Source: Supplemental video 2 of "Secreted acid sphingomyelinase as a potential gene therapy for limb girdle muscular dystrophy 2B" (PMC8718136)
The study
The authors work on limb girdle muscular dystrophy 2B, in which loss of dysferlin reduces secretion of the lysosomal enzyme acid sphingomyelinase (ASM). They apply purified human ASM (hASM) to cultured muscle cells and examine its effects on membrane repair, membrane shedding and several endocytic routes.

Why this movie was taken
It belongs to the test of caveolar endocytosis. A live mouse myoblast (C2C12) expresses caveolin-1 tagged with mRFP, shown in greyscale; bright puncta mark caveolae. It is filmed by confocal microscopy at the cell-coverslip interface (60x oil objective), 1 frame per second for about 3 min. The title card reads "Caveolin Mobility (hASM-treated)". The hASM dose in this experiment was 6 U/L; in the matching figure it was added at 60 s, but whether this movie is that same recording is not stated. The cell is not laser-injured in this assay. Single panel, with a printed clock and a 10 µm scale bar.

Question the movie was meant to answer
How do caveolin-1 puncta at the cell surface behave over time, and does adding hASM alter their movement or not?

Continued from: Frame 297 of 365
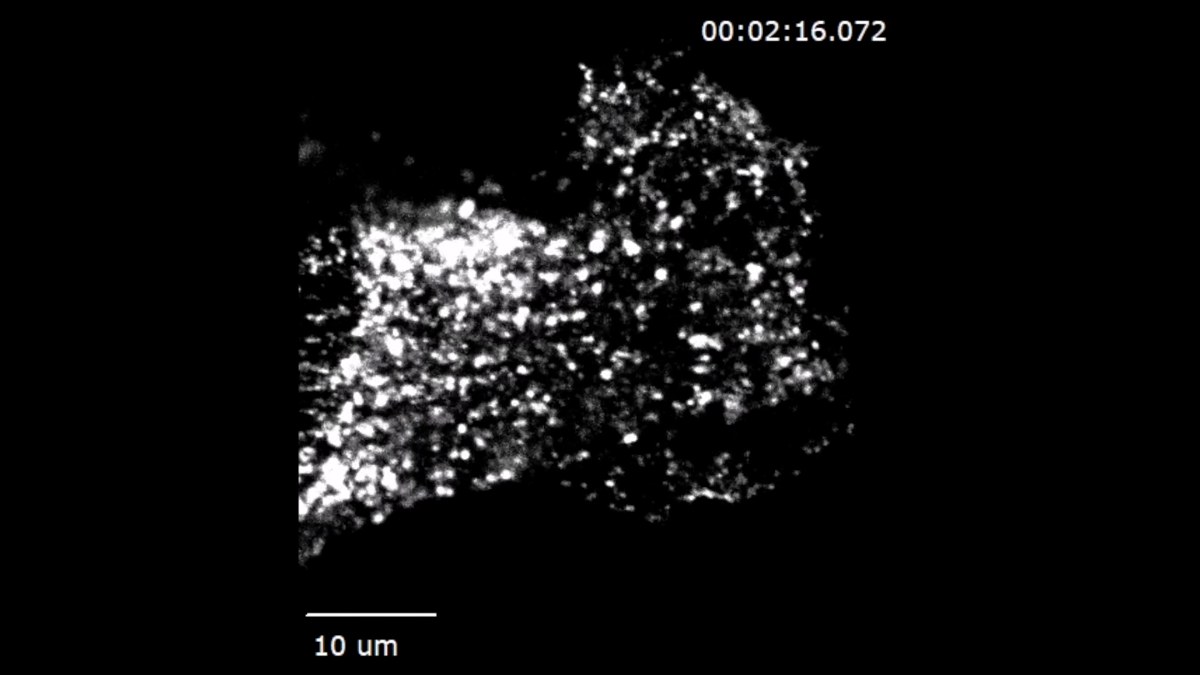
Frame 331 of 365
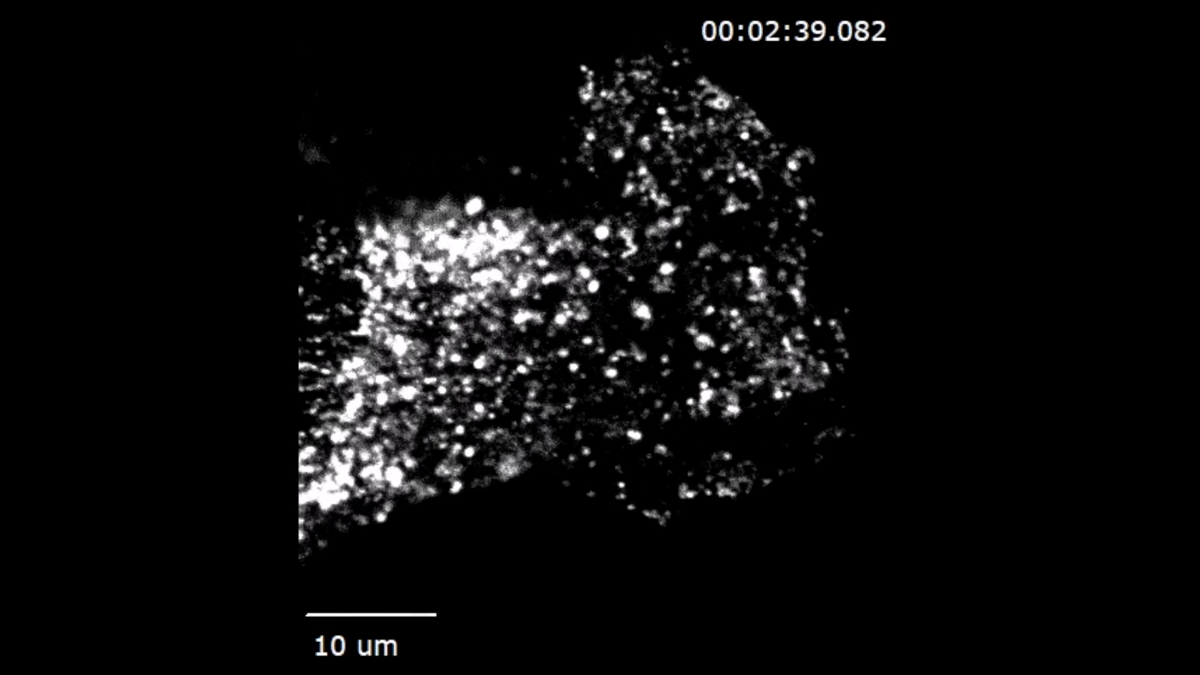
The myoblast now reshapes one caveolin-1 structure into a tubule-like form while most bright clusters stay close to their places, 76–99 s after hASM was cued. Beside the dense patch, a large compact punctum about 1.5 µm across, steady for at least half a minute before, begins to extend at about 136–140 s, becomes a bent strand roughly 3 µm long by 151 s, and is still there at 159 s. It is probably a caveolin-bearing endosome tubulating, perhaps pulled by a motor, or a chain of linked caveolae. Ceramide could favour such bending, but a rod and a strand also existed before hASM.

Nearby, the cell rebuilds other clusters: a dim body brightens into a large compact one by 155–159 s, while an elongated patch farther out contracts from about 147 s. More central puncta edge outward than inward, but the average shift is only about 0.1 µm and a similar bias appeared in earlier intervals, so these are individual moves rather than a coherent cortical flow.

The margin keeps extending: caveolin-1 collects in the new outgrowth at the lower edge, and more puncta occupy the upper process as it broadens into a small lobe. There is still no mass loss or general mobilisation attributable to the enzyme.

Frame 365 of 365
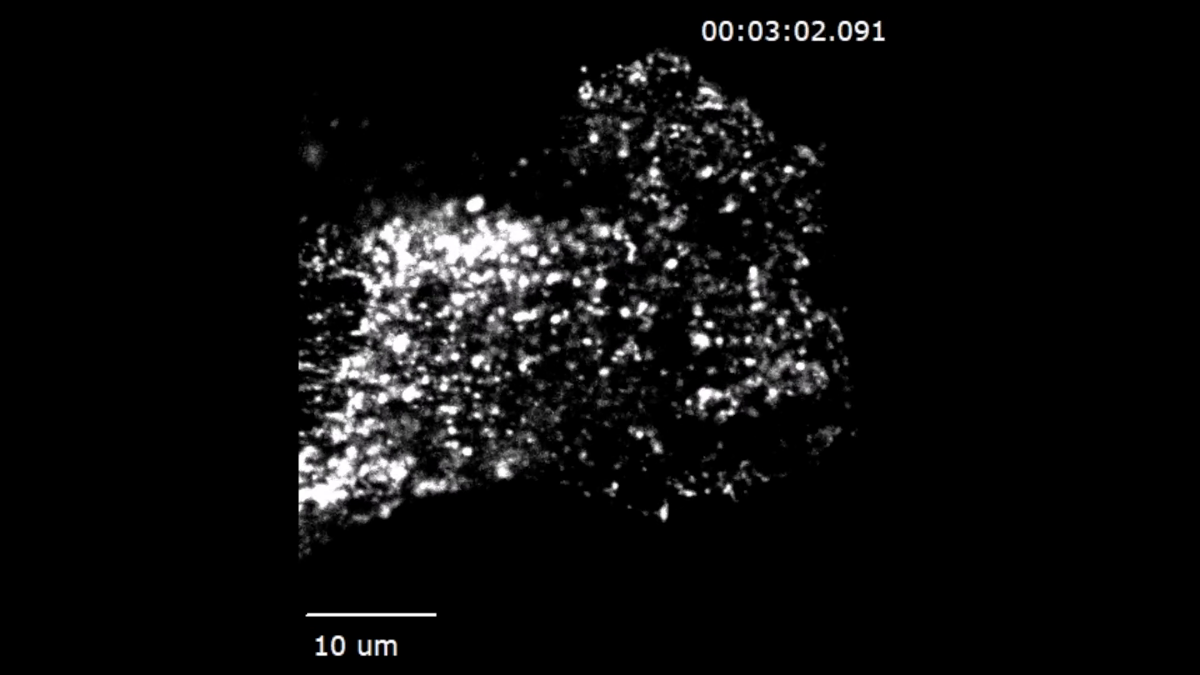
The myoblast ends about two minutes of hASM exposure with the same mix of anchored and rapidly remade caveolin-1 structures. The large outer cluster stays put to 182 s and has drawn back from an elongated patch to a compact form about 1.3 µm across by 160–170 s, much as it began. The compact body that formed by 155–159 s loosens by 163 s and breaks into smaller puncta. A bright punctum beside the dense patch shrinks away between 163 and 169 s. It may have left the focal plane, moved inward or dispersed, so this is not proof of uptake.

The bent strand beside it is still present at the end, some 40 s after it began to form, and the patch that had been contracting lengthens into a beaded column roughly 3 µm long by 166–170 s, which persists. Such durable chains are probably tubulating endosomes or linked caveolae, perhaps guided by the cytoskeleton. The upper lobe and lower outgrowth go on filling with caveolin-1.

Motion does not accelerate. The distance a followable punctum moves in 10 s has a median near 0.2 µm before hASM and throughout exposure, and the pattern of puncta persists equally well; an untreated companion cell behaves alike. Brightness also declines no faster than before. hASM therefore does not measurably alter caveolar mobility in this cell, though exchange with the cytoplasm or brief events could escape this reading.

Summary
In this myoblast, caveolin-1-mRFP marks caveolae and probably caveolin-bearing endosomes near the adherent membrane. In other cells, coat proteins, EHD2 and cortical actin hold most caveolae in place, while a minority bud and travel. The movie shows a similar mix of stable and changing structures. At 0 s, puncta densely cover the spread region. During the untreated first minute, a large punctum stays at its site while a neighbour shifts by 0.9 µm in 8 s and then stops. The spread region loses about a third of its brightness with little change in puncta number, and from about 54 s a band inside the lower margin starts to empty.

The hASM cue appears at 60 s. The enzyme should convert sphingomyelin to ceramide, but the large punctum keeps its site to 182 s, stretching into a patch from about 60–63 s and becoming compact again by 160–170 s. The lower band is mostly empty by 70 s and stays so. A ring present from about 5 s breaks up at 80–88 s. The early mover steps again at 128–136 s, a compact punctum becomes a bent strand from about 140 s, and a beaded column forms by 166–170 s. Meanwhile the upper and lower margins extend by 2–3 µm from about 100 s. The spread region ends sparser and dimmer, with no abrupt mass loss.

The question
The movie answers this for one cell: caveolin-1 mobility does not visibly change with hASM. Followable puncta move a median of about 0.2 µm in 10 s before the cue, in the first minute after it and in the last minute. The pattern of puncta persists equally well over 5 s in all three periods, and a speed-up of about 40% should have shown. An untreated companion cell gives similar persistence and a slightly larger displacement, about 0.25–0.28 µm, with no trend.

Nor is there evidence of extra uptake. The spread region dims by about half, but an untreated cell dims by about half over some 150 s, and here the decline is no faster after hASM than before. Bleaching probably contributes much of it. This contrasts with work in which sphingomyelinase triggered caveolar uptake [PMC3776555], although those experiments used other assays and conditions, and caveolin at the coverslip does not report internalisation directly. Display saturation, puncta too brief to follow and the single treated cell leave room for a subtle effect.

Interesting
1. A caveolin-poor band opens inside the lower margin while a caveolin-positive rim remains. Its signal starts to fall at about 54 s, is down about two fifths by 60 s and two thirds by 70 s. I am confident that the loss is local and began before hASM, but not of its cause. Raised tension could flatten caveolae there, or the membrane could lift from the coverslip. A tension probe, cavin-1 imaging and a membrane dye in TIRF would separate these.

2. Rings, a bent strand and a beaded column persist: the lower ring for about 75 s, and the strand for at least 40 s, to the end. They may be caveolin-bearing endosomes, some tubulating, or linked caveolae. I am confident of the shapes and durations. Rab5 or EHD2 co-imaging, correlative electron microscopy and nocodazole would test this; the ring precedes hASM.

3. One punctum alternates between holding and stepping: it moves 0.9 µm by 8 s, holds for nearly two minutes, then steps and wanders outward. This suggests a reversible tether rather than a fixed split into anchored and mobile classes. I am fairly confident of the track, since the punctum is bright and isolated, but not of the tether. EHD2 and microtubule co-imaging would test it.

